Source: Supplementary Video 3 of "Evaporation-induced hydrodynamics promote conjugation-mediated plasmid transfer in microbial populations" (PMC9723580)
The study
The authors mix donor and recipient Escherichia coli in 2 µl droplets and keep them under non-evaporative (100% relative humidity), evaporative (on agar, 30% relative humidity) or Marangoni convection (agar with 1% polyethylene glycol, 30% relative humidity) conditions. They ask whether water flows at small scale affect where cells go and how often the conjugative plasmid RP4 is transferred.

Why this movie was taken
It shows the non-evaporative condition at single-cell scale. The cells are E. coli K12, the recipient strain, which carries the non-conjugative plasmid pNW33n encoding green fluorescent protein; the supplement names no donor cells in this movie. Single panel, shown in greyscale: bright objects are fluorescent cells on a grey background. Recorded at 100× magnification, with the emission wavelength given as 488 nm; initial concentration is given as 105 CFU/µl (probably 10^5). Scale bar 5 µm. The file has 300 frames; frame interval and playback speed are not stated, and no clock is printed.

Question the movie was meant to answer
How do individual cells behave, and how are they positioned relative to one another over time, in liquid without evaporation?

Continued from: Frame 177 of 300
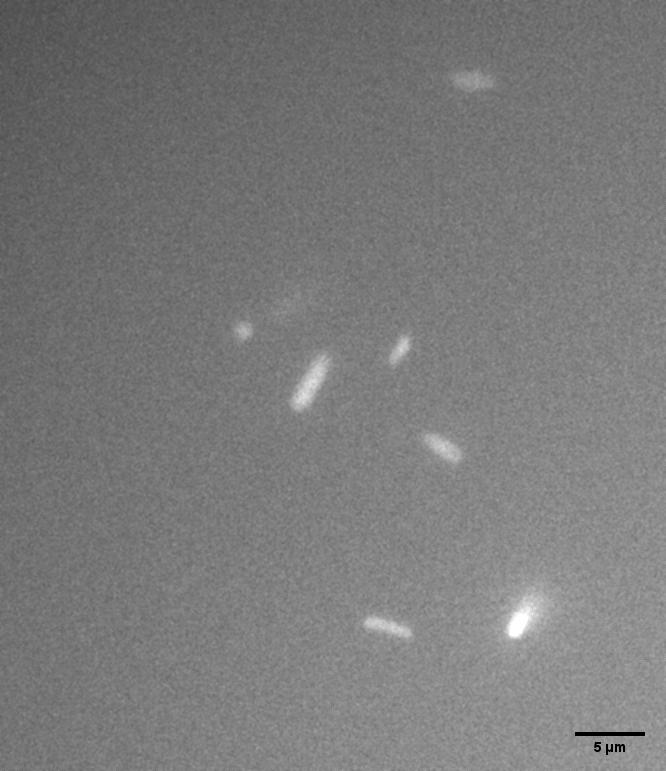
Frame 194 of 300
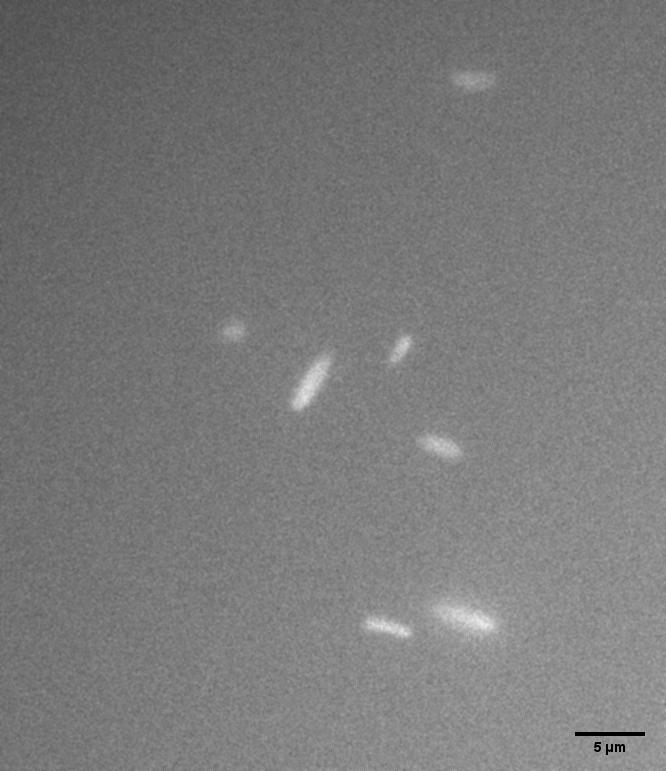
The swimmer, probably the newcomer, abandons its previous heading and comes in toward the lower fixed recipient, again stopping short of an encounter. It blurs completely at frame 180, then sharpens at the opposite pole, so its tilt through the focal depth has reversed, as a tumble might leave it. From frames 183 to 191 it travels about 4 µm, roughly along its axis. It then almost stops about 2 µm from the fixed rod and keeps turning in the same direction, about 75° in all. This fits swimming beside a surface, though slow tumbling or local flow could also turn it.

The rod that is probably the recent arrival rocks back and forth by up to about 45° while its centre shifts under 0.5 µm. That favours thermal wobble about a mid-body attachment over motor-driven rotation.

The short cell swings upright and back within about 1 µm, still apparently tethered, while its hazy neighbour fades, probably by changing depth, without visible contact. The four fixed rods hold.

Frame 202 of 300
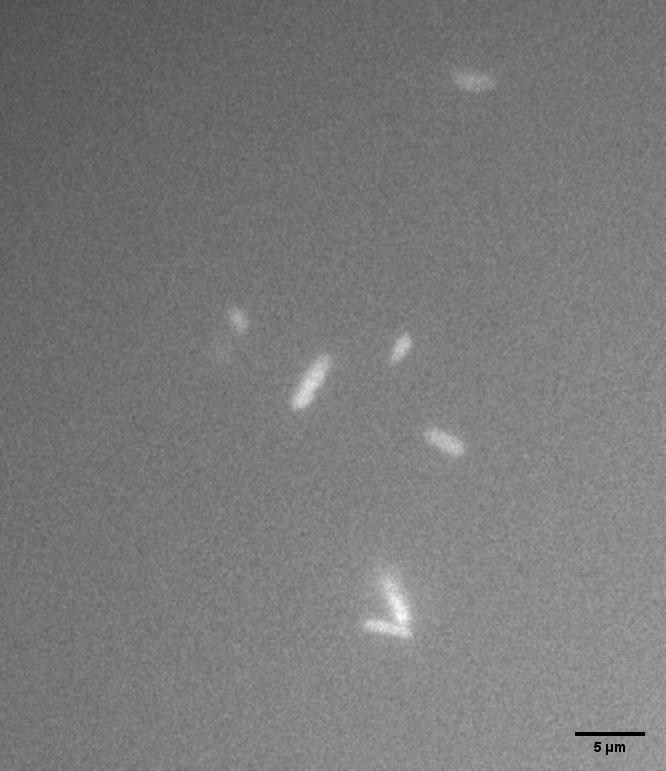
The swimmer, probably the newcomer, completes the encounter it had stalled before and brings one pole onto the lower fixed recipient. It closes the gap by frame 197 and slides about 2 µm along the fixed rod's upper side while rocking in angle and tilt. Between frames 199 and 202 its softer leading pole swings about 90° up and away, while its sharper trailing pole comes in to the fixed rod's near pole, forming a V. Both poles are sharp, so they share a focal depth and real contact is likely, though not proven. Blocking by the fixed rod could have deflected the swimmer, or a tumble could have coincided with its arrival. The fixed rod does not yield, supporting firm surface attachment. Earlier pairings broke, so adhesion cannot be assumed.

The recent arrival wobbles by about 10°, while the short cell turns within about 1 µm, still apparently tethered. A haze reappears beside it, probably its neighbour returning toward focus.

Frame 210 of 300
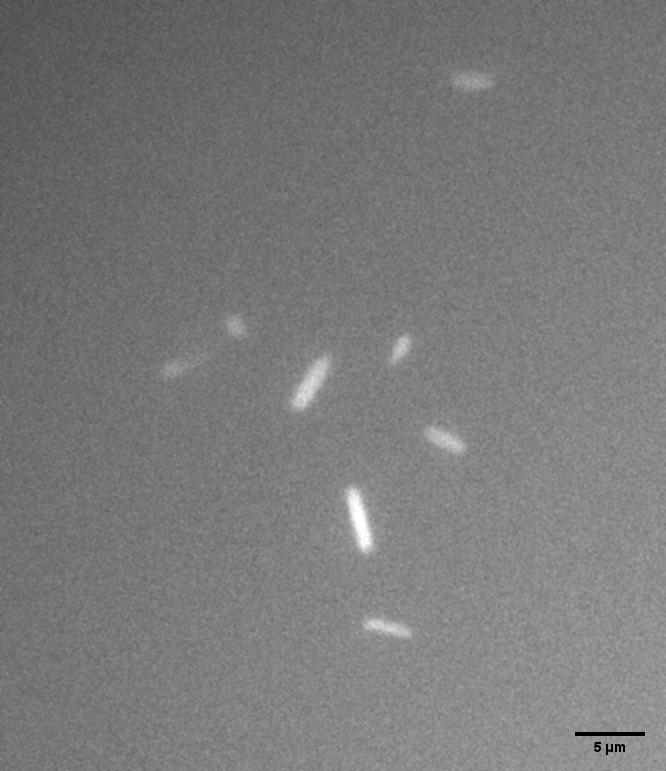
The swimmer, probably the newcomer, leaves the fixed recipient, so even a likely pole-to-body contact did not become adhesion. At frame 203 its trailing pole still overlaps the fixed rod, having slid toward mid-body. By frame 205 it is about 2 µm clear, and by frame 210 about 5 µm. It departs fastest, near 1.2 µm per frame, then continues at roughly 0.6 µm per frame, close to its own axis. The pole that swung free now leads, so the cell turned away rather than backed out, as after a tumble or a deflection. Sharp focus passes from trailing to leading pole and then spreads along the whole rod as it levels. Swimming explains this best: local flow would have to miss the fixed cells' neighbourhood entirely, though fixed cells alone cannot exclude it.

The short cell's hazy neighbour sharpens into a faint rod and moves about 3 µm away, so it too does not associate. The short cell turns in place; the other sharper rods hold.

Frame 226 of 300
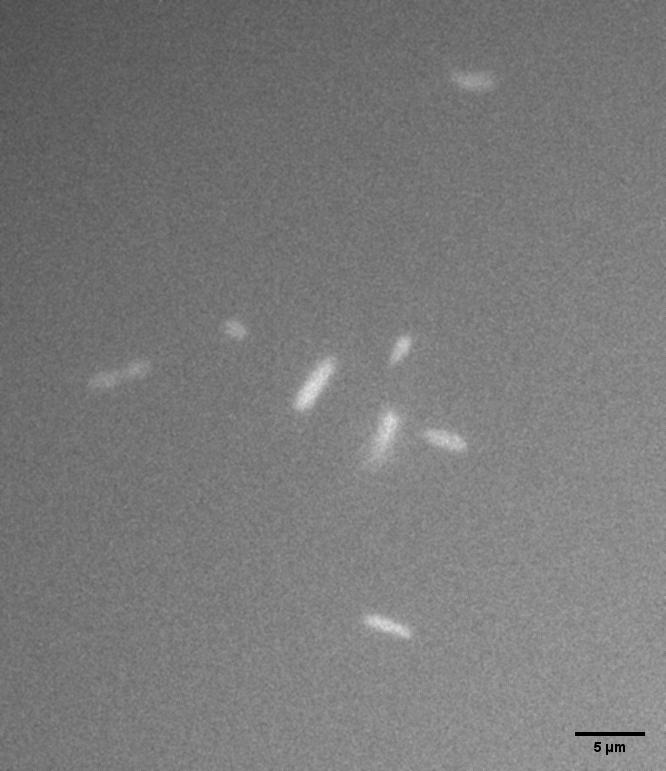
The swimmer, probably the newcomer, stops running and tumbles through depth before moving on, again without pairing. Until frame 215 its centre shifts less than 1 µm while the rod turns about 80° and foreshortens; by frame 218 it stands nearly end-on as a compact bright spot. At frame 221 the opposite pole is sharper, so its tilt has reversed, and it then blurs and partly refocuses. From frame 215 it moves about 6 µm, at roughly 0.5 µm per frame, ending about 2 µm from a fixed rod. A flagellar tumble could explain the turn, but at frame 221 the cell travels obliquely to its projected axis, so motion in depth or local flow may contribute.

The short cell's faint neighbour moves about 4 µm farther away, roughly along its axis, and now shows two lobes with a dim middle. It is probably the two-lobed rod that defocused after frame 106, since a haze led from there toward the short cell with only one gap, near frames 186–200; another dividing recipient is possible. Its lobes stay joined. The short cell and the sharper fixed rods hold.

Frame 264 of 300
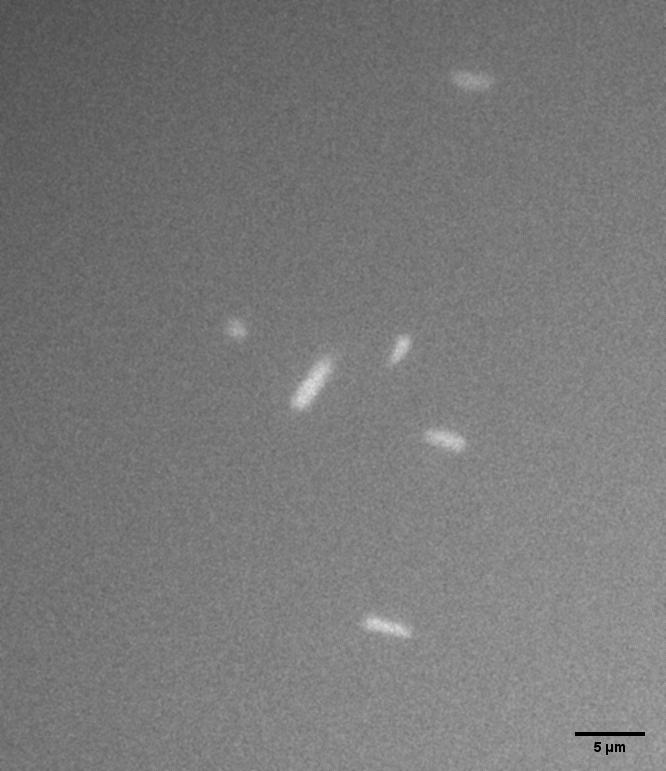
The two free recipients leave the imaged field, and their visits have left no aggregate behind. The swimmer, probably the newcomer, travels about 17 µm between frames 226 and 245, at roughly 0.8–1 µm per frame, while fading to a haze. The haze keeps that pace and leaves past the topmost fixed rod by about frame 260, making a run of nearly 30 µm with little turning, the strongest case for swimming. The blur shows it moving up or down through the liquid as well as along it. Near frame 232 it crosses between the central rod and its upper-right neighbour, but its blur puts it at a different depth, so this was probably a pass and not contact.

The two-lobed rod moves away from the short cell at about 0.4 µm per frame, close to its axis, and exits by about frame 250 with its lobes still joined; another faint recipient shows briefly at the same edge. The two headings differ by nearly 90°, which argues against one shared current; swimming fits the faster cell, while the slower could be swimming or drifting.

The short cell keeps turning within about 1 µm, still apparently tethered. The five sharper recipients keep their spacing. The lower fixed rod tilts by about 10° and returns by about frame 243, so its attachment has some give.

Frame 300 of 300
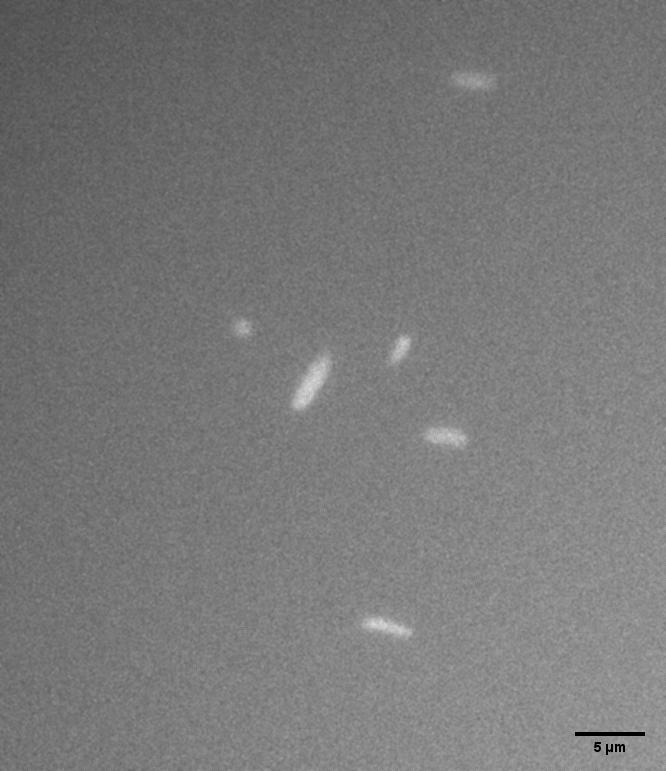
The recipients end the movie as six separate cells, held where they were and no closer together. With no free recipient visible at these moments, nothing brings new cells to the attached ones, and the nearest centres remain more than 6 µm apart. The rod to the lower right of the central cell, probably the recent arrival, rocks back and forth by about 10° with almost no displacement, as thermal motion would produce on a slightly flexible mid-body attachment. The short cell alternates between round and elongated profiles within about 1 µm, still consistent with a polar tether. The other four hold place and angle.

This stillness cannot by itself rule out flow, because attached cells resist it and no free cell is left as a tracer. The better evidence is the earlier independent headings. Across the movie, apparent contacts recurred but each was brief, and none built an aggregate. If donors met recipients this way, mating contacts would probably be short; how often they would occur cannot be timed here, and no conjugation is tested.

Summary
Recipient *E. coli*, made visible by cytoplasmic GFP, share a droplet without evaporation. Some hold to what is probably a surface, while others move independently through depth. About nine separate cells are visible at frame 1. Four rods keep their places throughout, apart from a 10° tilt of one near frames 222–243, and a short cell pivots within about 1 µm, probably on one pole. Free cells travel on different headings, often along their own axes, and tend to repeat the direction of the previous step. Attached cells only jitter without such memory. Brownian motion alone therefore does not explain the free cells; swimming, sometimes weak and often interrupted, is the simplest reading.

Apparent contacts recur but are brief. A two-lobed rod overlaps the central rod at about frames 62–82, then leaves. The recent arrival travels about 19 µm by frame 83, then stays near one spot. One visitor lies beside the central rod at frames 112–113 and departs. A newcomer meets that rod from frame 121, lies beside it at frame 133 and leaves by 136. The same cell then passes the arrival, meets the lower fixed rod at frames 197–203, and leaves the field by about frame 260. Six separate cells remain at frame 300.

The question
The movie answers partly. Without evaporation, recipients stay dispersed: attached cells keep their spacing, free cells move on separate headings, and close approaches break within tens of frames (62–95, 111–120, 121–136, 197–205). No aggregate forms by frame 300. The differing headings, clearest at frames 7–13 and 226–251, argue against one shared current, although two neighbours moved together near frames 40–47, so brief local flow remains possible.

Cell identities across blur are probable, and overlap can mimic contact. One field with few cells and no frame interval cannot give encounter rates or show what evaporation changes at this scale. Without named donors, the movie says nothing directly about RP4 transfer.

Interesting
First, the recent arrival changes from a long run (frames 58–83) to swings of about 90° (to frame 168), then rocking of about 40° (178–194) and finally about 10° (265–300). This could be attachment tightening with time. I am confident of the shrinking swing, less so of its cause. Tracking cells in flagellar-motor and adhesin mutants, with gentle flow applied, could test it.

Second, one probable swimmer repeatedly reorients and runs (frames 101–260) while other cells hold still. This could reflect surface attachment or cell-to-cell differences in motility. I am confident of the differing behaviour and fairly confident of active swimming, but no flagella are seen. Flagellar staining, a paralysed-motor mutant and passive tracer beads, imaged with known timing, would separate swimming from flow.

Third, a two-lobed rod (frames 1–106, and probably again at 201–250) keeps a dim middle, perhaps a division site. I am moderately confident of the lobes and that it is one cell, and unsure of their cause. Membrane dye and labelled FtsZ would show a septum; longer imaging would show whether daughters separate.

